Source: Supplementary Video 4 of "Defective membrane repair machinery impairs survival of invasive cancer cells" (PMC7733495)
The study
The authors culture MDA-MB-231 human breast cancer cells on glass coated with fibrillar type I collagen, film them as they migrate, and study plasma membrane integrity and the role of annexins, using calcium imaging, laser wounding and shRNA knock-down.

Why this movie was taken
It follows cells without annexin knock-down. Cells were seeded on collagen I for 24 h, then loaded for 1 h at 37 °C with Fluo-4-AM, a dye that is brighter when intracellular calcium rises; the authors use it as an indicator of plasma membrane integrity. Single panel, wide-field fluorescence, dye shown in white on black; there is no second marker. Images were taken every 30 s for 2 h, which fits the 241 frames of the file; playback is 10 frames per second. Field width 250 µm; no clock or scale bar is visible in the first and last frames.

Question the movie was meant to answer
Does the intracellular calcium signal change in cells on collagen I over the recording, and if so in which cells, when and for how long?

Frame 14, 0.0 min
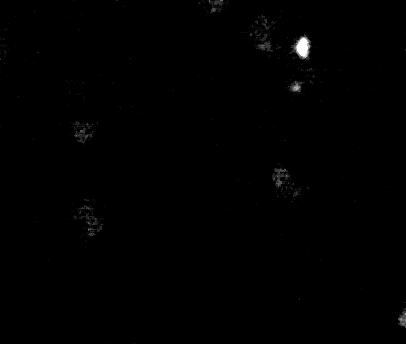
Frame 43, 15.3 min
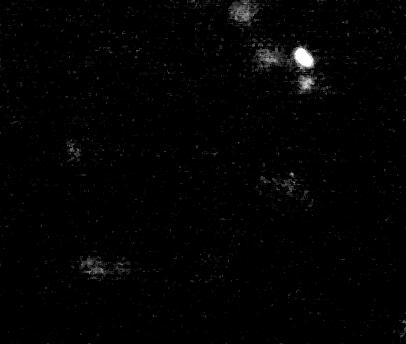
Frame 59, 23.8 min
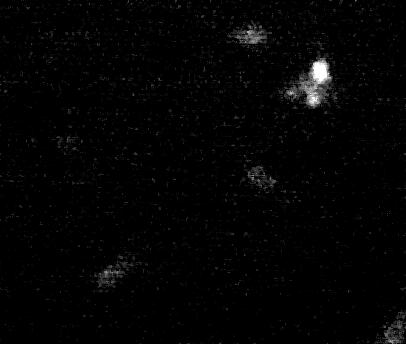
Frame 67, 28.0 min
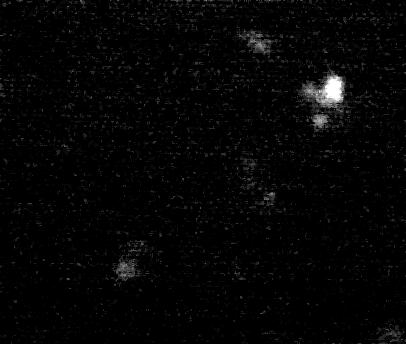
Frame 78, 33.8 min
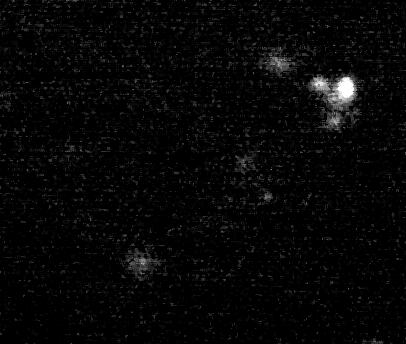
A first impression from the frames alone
Three-minute calcium rise that starts and stays strongest in a newly visible lobe. Seen: the signal jumps between 7.9 and 8.5 min, is about 2.5-fold higher at 9-10 min, and is back by 11.6 min. The lobe, barely evident at 6.3 min, is the brighter part at 10.0 min and remains visible but dim at 13.2 min. Inference: influx may enter at or near a new protrusion or collagen contact and spread, as expected for a local breach or local channel opening. A dim neighbour being touched is the alternative. This rise lasts several times longer than the central cell's pulse, so the two may differ in size of breach or in mechanism.

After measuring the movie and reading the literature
Two touching cancer cells flash with calcium together
A brief calcium flash that seemed to start in a new bump on one migrating cancer cell is more likely a flash in two touching cells, which the authors already marked and plotted as two cells; at one picture every 30 seconds the movie cannot show where it began.

The decisive tests, a membrane label and faster sampling, cannot be run on this movie. So the place where the calcium entered, and its cause, stay unknown.

The rise itself is real. In one event, the lower-left object brightens in frames 30-34, far above noise and unsaturated, while none of three other regions rises at its onset. It lasts five frames, about 2.5 min, against one frame for the central cell.

The claim that it starts in the lobe is not supported. Both parts are low at frame 29 and bright at frame 30. By then the main disc has reached its maximum (98 of 98) and the lobe about 60% of its own (96 of 161). One measurement cuts the other way: at frame 30 the centre of the main body has made about 91% of its rise, the strip beyond it only 28%, though the farthest arm 65%. The cell is moving and light spills between parts, so a start on the lobe-facing side or at the interface is not excluded.

The lobe is also not securely new. The export is clipped at black, so a dim body can be present and unseen. A phase-visible cell to the right shows this: its mapped position carries a faint signal over seven control areas that is absent in frames 1-8.

Two touching cells is the best reading. The source paper marks the parts with two arrows, each a cell of interest, and plots two traces. Its phase image shows two touching bodies at that place, within a registration error of about 7-14 pixels. Two peaks persist in 12 of 12 sampled frames from 32 to 54, and their brightness ratio changes during the event. Against this, the second peak is lost at frames 56-60 and essentially throughout 72-96, the valleys are shallow, and the second body cannot be tracked before the event. One two-lobed cell remains possible.

The event is thus already in print. What the paper does not discuss is that the two parts rose in the same frame. It infers rupture and resealing. Spread to neighbours after wounding is known in breast cancer lines but weak in MDA-MB-231 (PMC5982755). Video 8 shows pulsing in one touching knock-down group but no order. One event at 30-s sampling cannot choose between a shared injury, spread and coincidence.

For reuse: Figure 3's minute labels match the movie's frame numbers, so its times appear doubled against the 30-s interval in Methods.

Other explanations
1. Influx at a new protrusion of one cell, spreading inward (about 8%). For: lobe brighter at f31-34; at f30 the main body's centre has risen more than the strip beyond it. Against: no lobe lead between f29 and f30; the farthest arm rose more than the middle strip; a ratio of 1.5 or more held for four 30-s frames, whereas a cytosolic gradient should level in seconds (general knowledge); Fig 3 treats two cells.
2. One two-lobed cell, global rise with uneven dye or thickness (about 11%). For: same-frame rise; parts merge at f56-60 and f72-96. Against: parts do not scale together; phase and Fig 3.
3. Display or focus artefact (about 1%). Against: local, unsaturated, smooth over 5 frames, 0 of 3 other regions respond. Black clipping does exaggerate the lobe's novelty.
4. Within the two-cell account: start at the contact, shared pull, spread by ATP or gap junctions, or coincidence; undecided.
5. Longer duration than the central pulse meaning a larger breach: 5 frames versus 1, one event each; untestable.

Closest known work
PMC7733495 (source, opened): the same event in the same cells, drawn and plotted as two cells. Left over: same-frame onset and 5-frame duration are not discussed.
PMC5982755 (opened at passages), nearest independent paper: scratch-wounded breast cancer cells, Fluo-4; neighbours follow within seconds through ATP/P2Y2 and internal stores (shown mainly in MCF-7); neighbour response weak in MDA-MB-231 (peak dF/F 0.26 versus 3.3 at the edge). Same: adjacent cells rise nearly together. Differs: deliberate wound, confluent layer.
PMC12153901 (opened at passages): review of mechanical intercellular calcium waves through gap junctions and ATP.
PMC11398502, PMC10241516, PMC6491720: found in a check, not opened.
New after these: only one unexplained joint flash in a migrating pair.

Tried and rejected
Lobe lead sought by discs, two-Gaussian fits, profiles and strips: no lead between parts, but an uneven, non-monotonic rise across the main body at f30 that I cannot separate from movement and spill-over. No positive control for a sub-30-s lead exists in the movie, so this null is weak. Saturation, duplicate frames and field-wide jump checked: none. Whole-movie transient search was swamped by moving cells (734 detections), so no event rate or chance of coincidence is given. Continuous identity of the parts failed at f56-60 and f72-96. Video 8 could not order the bodies. Seven searches gave no direct match.

